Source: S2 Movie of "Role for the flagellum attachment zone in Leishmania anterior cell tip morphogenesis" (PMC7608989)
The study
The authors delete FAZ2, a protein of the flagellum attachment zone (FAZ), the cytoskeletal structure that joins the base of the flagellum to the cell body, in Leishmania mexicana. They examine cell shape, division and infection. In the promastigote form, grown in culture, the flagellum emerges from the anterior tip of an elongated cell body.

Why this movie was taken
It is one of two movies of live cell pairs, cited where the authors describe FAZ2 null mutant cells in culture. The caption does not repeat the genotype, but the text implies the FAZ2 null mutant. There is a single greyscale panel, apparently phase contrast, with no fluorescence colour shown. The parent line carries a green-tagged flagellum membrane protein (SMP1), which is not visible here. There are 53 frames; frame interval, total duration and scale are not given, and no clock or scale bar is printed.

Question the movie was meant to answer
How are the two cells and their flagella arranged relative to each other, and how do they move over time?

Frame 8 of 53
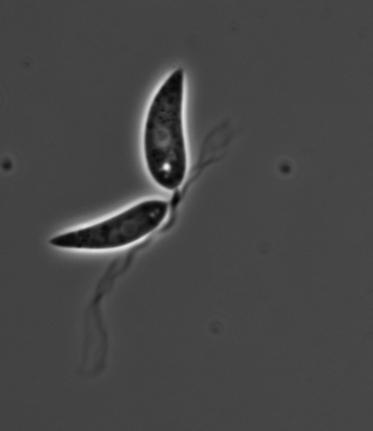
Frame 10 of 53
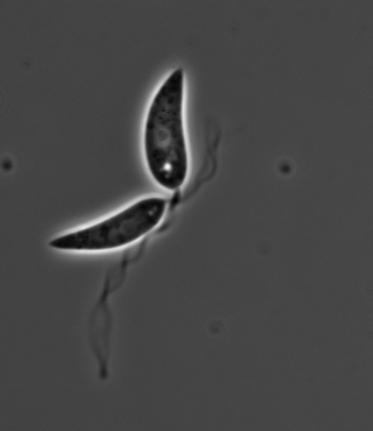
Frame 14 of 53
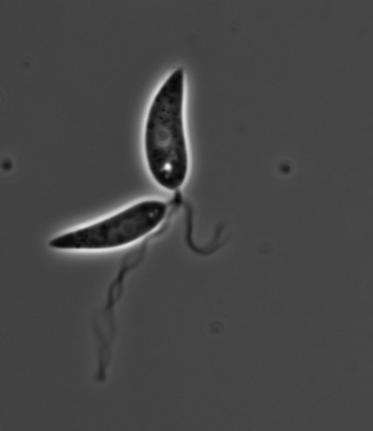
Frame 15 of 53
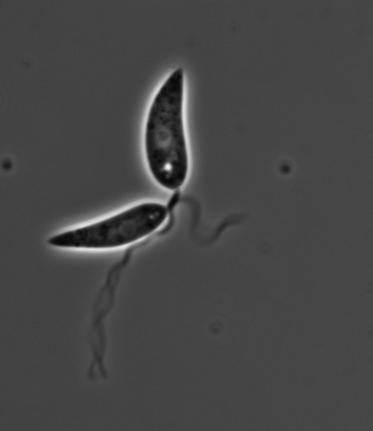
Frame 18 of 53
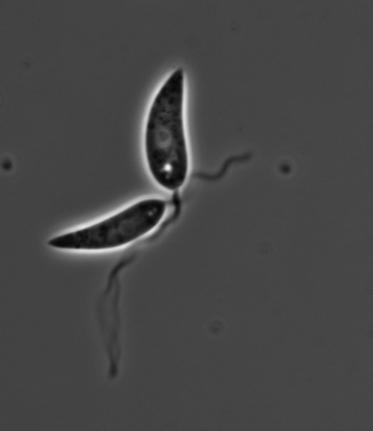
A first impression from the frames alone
One flagellum switches from a fast, small beat to slow, large swings while its joined partner keeps the fast beat. In the frames, both free flagella start as faint doubled outlines, meaning several beat positions in each exposure. From about frames 10 to 14 the mobile one becomes a largely single line making wide swings, and the trailing one stays doubled to the end. Established knowledge: Leishmania flagella can change between symmetric tip-to-base waves and asymmetric base-to-tip bends. Inference: the switch is set within each flagellum, so the join does not force a shared beat state even if the membranes are continuous. That would limit how freely a regulator such as calcium or a cyclic nucleotide spreads between them.

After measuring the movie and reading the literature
One of two joined flagella changes its beat
In each of two filmed pairs of Leishmania cells joined by their flagella, one flagellum changes between a fast narrow beat and slow wide waves while its partner does not make the same change, although in one pair the partner also altered its beat a few frames earlier.

Two Leishmania cells, most likely FAZ2 null mutants, lie with their anterior ends together and their flagella joined near the base. Several things the claim needs cannot be tested here: wave direction, absolute frequency, signalling messengers and unjoined controls. One test that could be run, whether the partner stays constant, gave a mixed result.

For nine frames both flagella of the S2 pair beat fast and shallow, leaving doubled outlines. From frame 10 the mobile flagellum changes. Its direction, steady within 3 degrees, now swings between -58 and +65 degrees about every seven frames, with deep U and S bends. The trailing flagellum shows no detectable change in width at that time (5.9 against 4.8 pixels, p=0.27, a weak test). The first reader's central observation is therefore real, with two corrections: the mobile line stays multiple in many frames until about 38, and at frames 39-46 the trailing flagellum narrows, its base stands still in a loop and its tip draws back, while the mobile one also slows.

In the S1 pair the long flagellum makes slow, strongly curved waves and returns to the doubled fast form at frame 18. So an uncopied change of beat form is seen in 2 of 2 pairs. But the S1 partner is not constant: its beat narrows from about 10 to 6 degrees from frame 13-15, shortly before that switch, and widens again briefly later. A partner with no detected change is thus 1 of 2. Partial coupling, out-of-plane turning and chance remain possible.

What is seen is that two joined flagella can hold different beat forms at once. That each is set within its own flagellum is inferred. The switch itself is ordinary: single L. mexicana flagella change between fast tip-to-base and slow base-to-tip beats through a stalled bend with fast waves beyond it, and cAMP can reverse the wave in demembranated L. donovani. The lower cell's tilt follows the mobile flagellum one frame later (r=0.87, lag chosen afterwards), so the strokes move that body.

The proposed limit on calcium or cyclic nucleotide spread is not supported. The paper shows an indirect bridge, a separate membrane-bound structure held by FAZ-like densities, so no shared interior is known.

The source paper uses the movies only to show connected cells and measures swimming tracks, not beats; S2 Fig only counts connected cells. I found no report of one of two joined Leishmania flagella switching alone; Vickermania's joined flagella are said to act as one. This is a modest new case, limited to two pairs.

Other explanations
1) Coupled flagella with partial or delayed response (about 0.2). For: S1 partner narrows about 3-5 frames before the long flagellum's switch; S2 trailing base stalls at 39-46 while the mobile one slows. Against: no detected partner change at the S2 switch (p=0.27); trailing position does not follow the mobile angle at 10-38 (r=0.06); neither partner copies the other's beat form. 2) Passive pivoting at the join (about 0.07). For: body and join move with the strokes. Against: the flagellum itself takes deep U and S shapes, and the body lags the flagellum. 3) Exposure or aliasing artefact (about 0.03). For: no timing given. Against: both flagella share each exposure yet differ; nearly identical sharp lines at 44-45 need slow motion. 4) Out-of-plane rotation (about 0.05). For: would change apparent width, including that of the S1 partner, whose mean angle drifts from 200 to 247 degrees. Against: S2 body tilt varies by only about 5 degrees.

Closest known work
Nearest, PMC7595685 (opened): single L. mexicana flagella switch from symmetric to asymmetric beat through a stalled bend with fast distal waves; both beats can coexist in one flagellum. Same: the switch, and a standing bend like S2 frames 39-46. Left as new: seeing one of two physically joined flagella switch without the other copying it, in 2 pairs. PMC5110981 (opened): cAMP causes wave reversal in demembranated L. donovani; no joined cells. PMC7712620 (opened): Vickermania's two joined flagella are said to act as one entity; different genus, both flagella on one cell. PMC11098555 (search abstract only): mechanically coupled Chlamydomonas flagella. PMC6077732 could not be opened.

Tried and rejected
My first draft said the S1 partner stayed unchanged on both sides of the switch; measuring it showed a change, so that was withdrawn. Outline counts along arcs did not separate doubled from single lines. Dot-based drift tracking failed; body registration was used. Lower-body x against mobile angle at zero lag did not beat circular shifts (0.46 against 0.70); r=0.87 at lag +1 is descriptive only. Beat frequency not estimated: no frame interval. Membrane continuity rejected as unsupported.

